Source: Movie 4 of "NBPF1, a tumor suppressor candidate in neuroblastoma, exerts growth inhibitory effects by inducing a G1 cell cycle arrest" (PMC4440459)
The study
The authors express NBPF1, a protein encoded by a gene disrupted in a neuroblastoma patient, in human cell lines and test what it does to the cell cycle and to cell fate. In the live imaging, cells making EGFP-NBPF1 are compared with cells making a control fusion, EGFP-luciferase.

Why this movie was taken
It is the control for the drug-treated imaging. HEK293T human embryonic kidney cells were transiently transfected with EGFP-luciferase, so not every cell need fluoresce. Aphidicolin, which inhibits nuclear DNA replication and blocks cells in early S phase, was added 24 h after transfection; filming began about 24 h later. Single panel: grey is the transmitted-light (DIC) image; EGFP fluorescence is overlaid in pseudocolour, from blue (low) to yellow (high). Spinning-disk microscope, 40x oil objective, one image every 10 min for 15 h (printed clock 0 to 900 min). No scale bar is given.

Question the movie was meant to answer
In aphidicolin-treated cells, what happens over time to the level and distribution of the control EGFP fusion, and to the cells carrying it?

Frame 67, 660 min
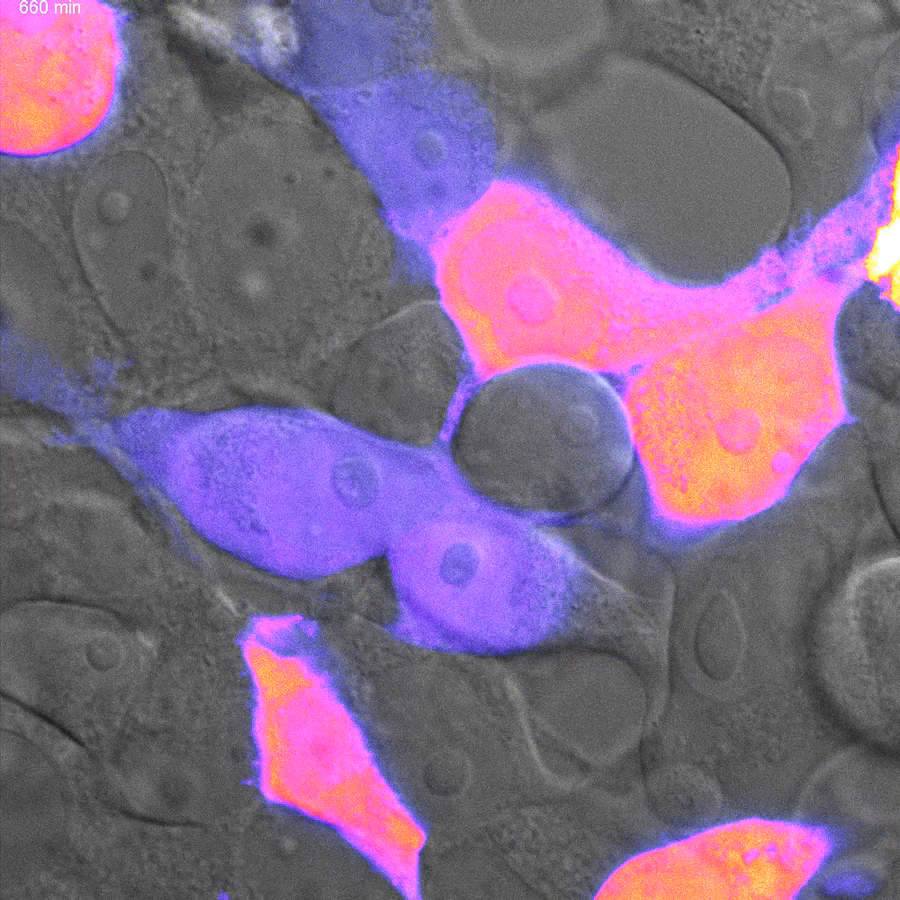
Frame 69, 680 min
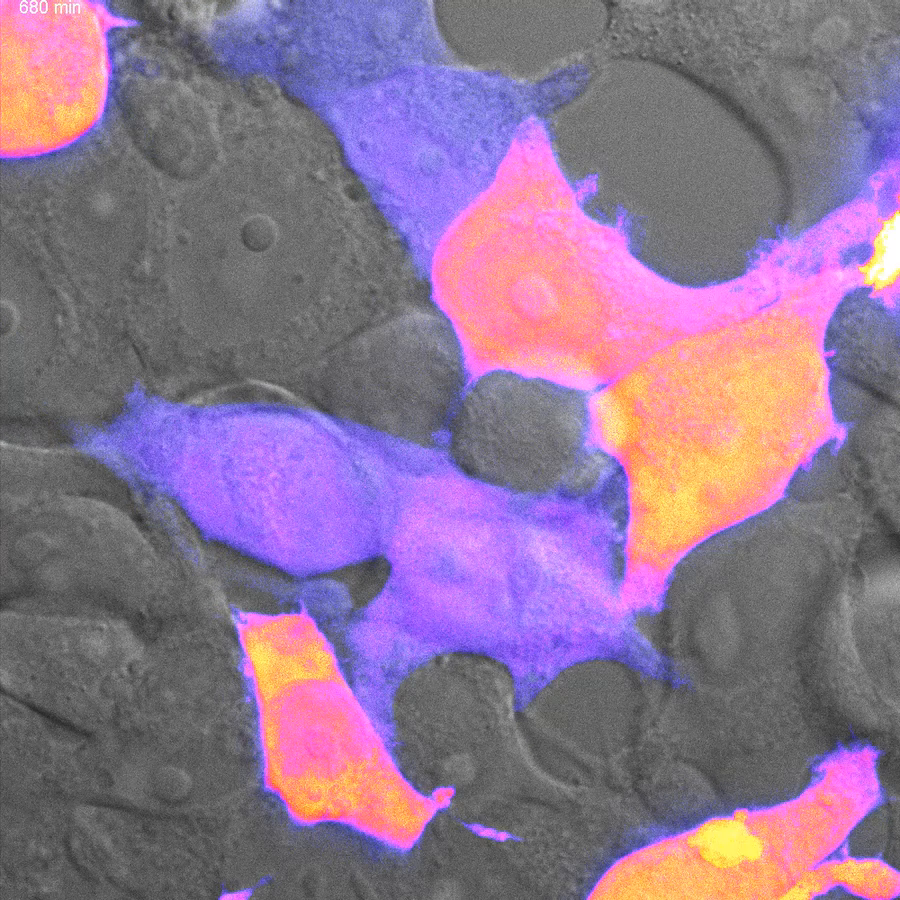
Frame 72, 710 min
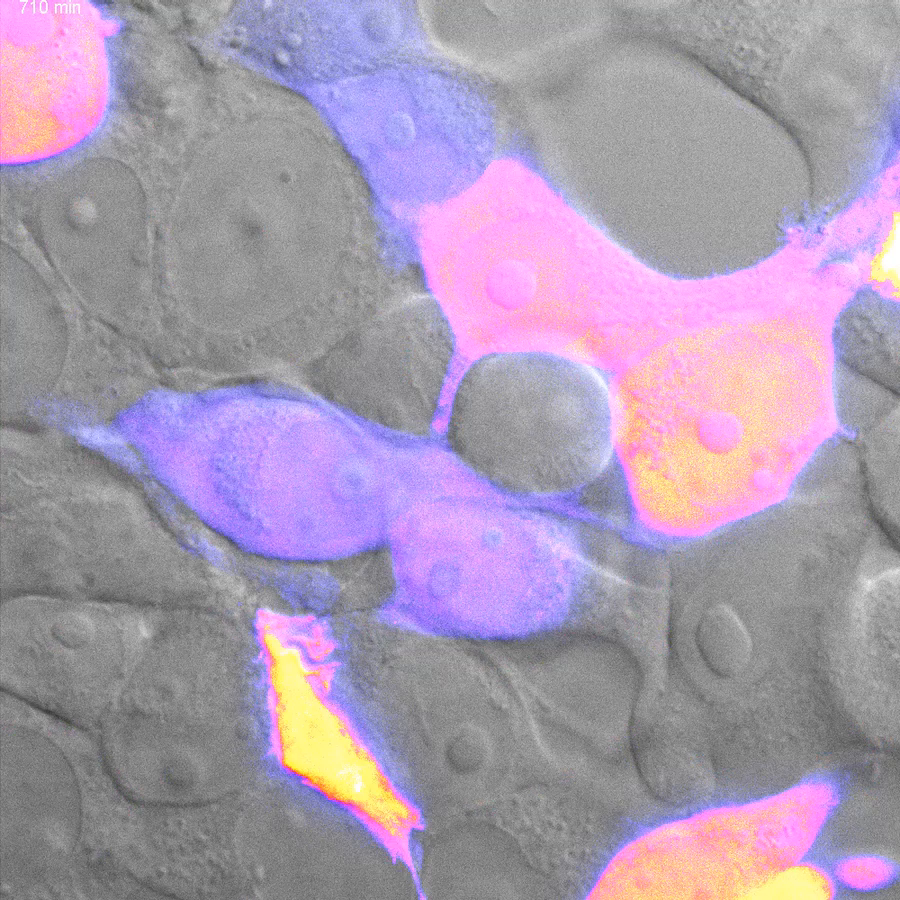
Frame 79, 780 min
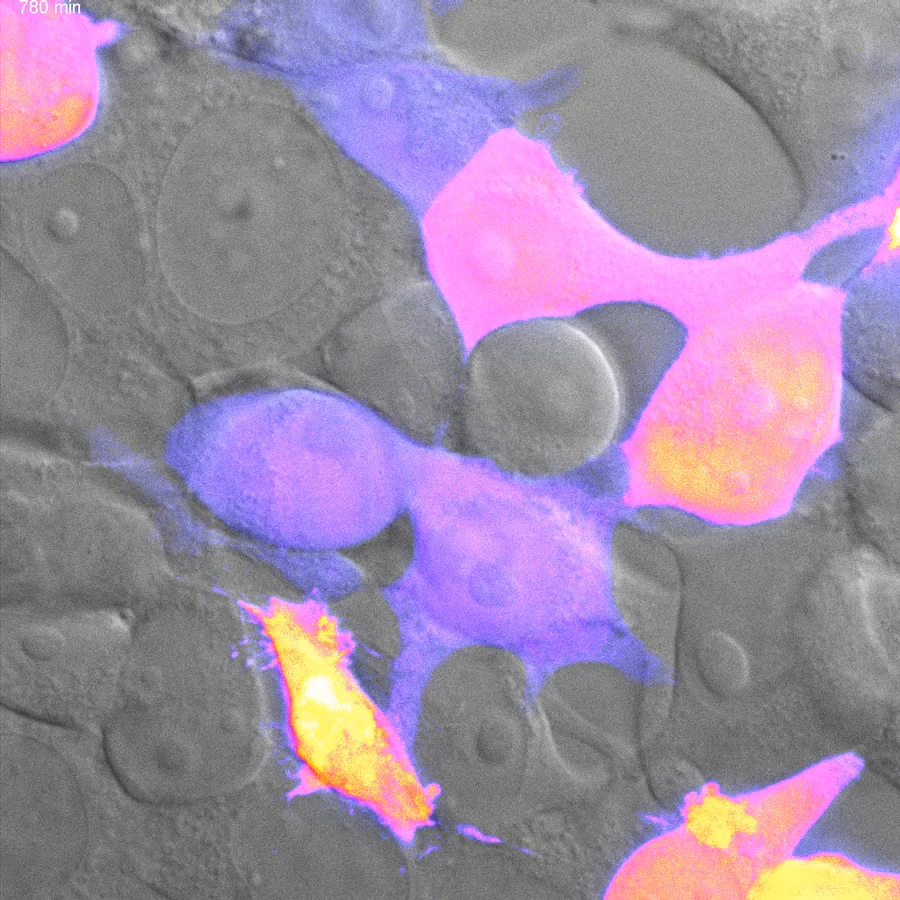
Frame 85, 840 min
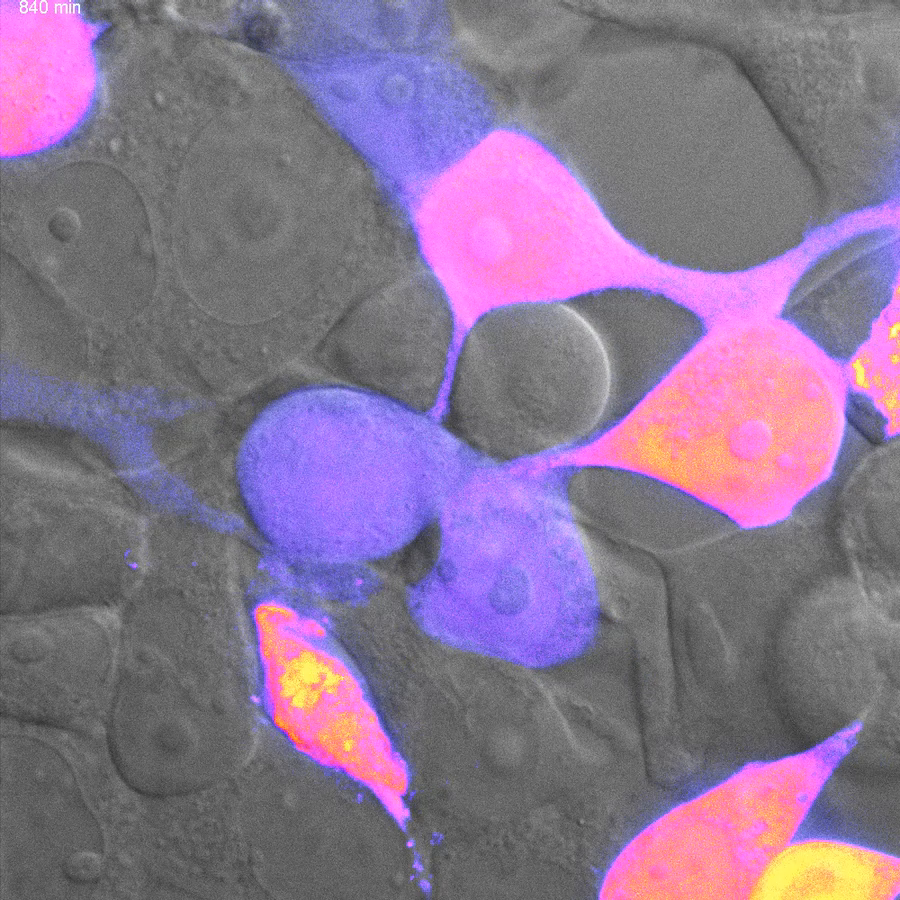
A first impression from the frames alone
Possible neighbour-driven extrusion: undercrawling, footprint loss, then rounding of an intact cell. From about 590-600 min the strong expresser pushes a blunt protrusion beneath the enclosed cell. The enclosed cell's basal footprint shrinks by 680 min while one domed body stays above. After the strong expresser withdraws, the enclosed cell does not respread but is nearly spherical from 770 min to the end, with smooth space beside it and no fragmentation seen. Replication stress has been linked to cell extrusion in C. elegans and in mammalian epithelial cells, so aphidicolin may favour expulsion. The cell could equally be losing its own adhesion, with the neighbour just filling space.

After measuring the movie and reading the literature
Cell rounds over a neighbour; extrusion not shown
One kidney cell hemmed in by fluorescent neighbours lost most of its foothold and became a dome, but it had shrunk and recovered once before, was already shrinking and domed before the supposed push, and was not seen to leave the layer.

What would prove extrusion could not be tested: there is no z-stack, no adhesion or actin label, and one field per condition. The claim rests on one cell, and 0 of 3 other movies showed the same sequence, surveyed at spaced frames.

That cell does end as a dome on a reduced base. The proposed sequence is what fails. It starts at 590-600 min, when a blunt process of the bright neighbour seems to push beneath. Because the microscope jumps between focal planes, I compared lower-plane frames. The unlabelled area falls from 28,543 px at 340 min to 16,595 at 580 and 12,120 at 680 min; 73% of that loss precedes the push, and 71-73% at other thresholds. A bright-rimmed dome is already visible at 460-500 min, of similar radius to the later one, though circle fits were weak.

One measurement cuts against a simple steady decline. Area had already dropped from 33,032 px at 110 min to 15,269 at 270 min, then recovered to 28,543. The 73% therefore depends on starting from that peak. The earlier episode does show that shrinkage of this size can reverse, so shrinkage alone is not expulsion.

The push is also doubtful. A tongue from the bright cell is present by 250-340 min and a strand divides the footprint from 330 min. The strand later sweeps toward the bright cell: the left lobe grows from 2,292 to 10,356 px between 490 and 620 min while the right falls from 20,605 to 4,155. This suits withdrawal of an old process. Yet the wedge is blunt and points inward at 600-640 min, so active pushing is not excluded, and a neighbour process did lie beneath the cell during most of the later decline. The cell may equally have spread over the strand.

The cell stays in place to 900 min with an angular basal corner. One fluorescent neighbour also rounds. Rounded cells appear in all three other movies, including both undrugged ones, some mitotic, so nothing points specifically to aphidicolin.

Fig. 3A prints these stages without comment; the paper discusses EGFP level and aggregates. The nearest paper opened, PMC7810754, already shows neighbour lamellipodia beneath extruding apoptotic MDCK cells; PMC10165398 describes interphase rounding after partial loss of adhesion. Nothing new is established.

I favour rounding in place over a pre-existing process (about 55%), with neighbour-driven extrusion at about 20%. Cause and mechanism are untested.

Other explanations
(a) Neighbour-driven extrusion: about 20%. For: processes lie beneath the cell while its area halves; both area falls happen among active neighbours; blunt front at 600-640 min. Against: most of the later loss and the doming precede the reported push; the left lobe enlarges as the strand passes; basal corner still present at 900 min. The first reader's refuter, shrinkage before any protrusion, is NOT met: a process was present from 330 min.
(b) Mainly optical: about 10%. For: focus jumps. Against: area falls in matched lower-plane frames.
(c) The enclosed cell spread over the strand (overcrawl at 310-340 min, when area rose) and later slid off: about 10%. For: the area rise and left lobe at 310-340 min. Not separable without z.
(d) Two stacked unlabelled cells, early dying or mitosis: about 5%. Against: one body with one nucleolus spans both lobes; no division or blebs by 900 min. Early dying is not excluded.
Aphidicolin as cause: untestable, one field per condition; rounded cells also in 2 of 2 undrugged movies.

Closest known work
Nearest opened: PMC7810754 (passages read). MDCK neighbours extend Rac1-dependent basal lamellipodia beneath laser-killed apoptotic cells and, with an actomyosin purse-string, extrude them. Same: neighbour process beneath a rounding cell. Differs: apoptosis, polarised epithelium and actin imaging there; here no death or extrusion shown.
PMC10165398 (passages read): partly de-adhered interphase HeLa cells round by actomyosin/ERM; it cites contractility-driven detachment in HEK293T. Same: rounding with footprint loss. Differs: enzymatic trigger, shorter time.
Search results only, not opened: PMC8860846, PMC10112887; PMC13621968, starvation-induced extrusion of DNA-damaged cells. The C. elegans/mammalian replication-stress extrusion papers named by the first reader were not found in five searches, so that link is untested.
Left as new: nothing established; one anecdotal cell.

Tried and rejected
First segmentation lost frames at the crop border, replaced by a check and repeated at three thresholds, which also exposed the earlier fall and recovery. Brute-force circle fit gave no output; the Hough fit is usable only where the rim was clear. Strand-intensity profile and automatic left-cell shape were unreliable and are not used. Rounding rates per condition were not counted: one field each, different crowding and apparent cell size.

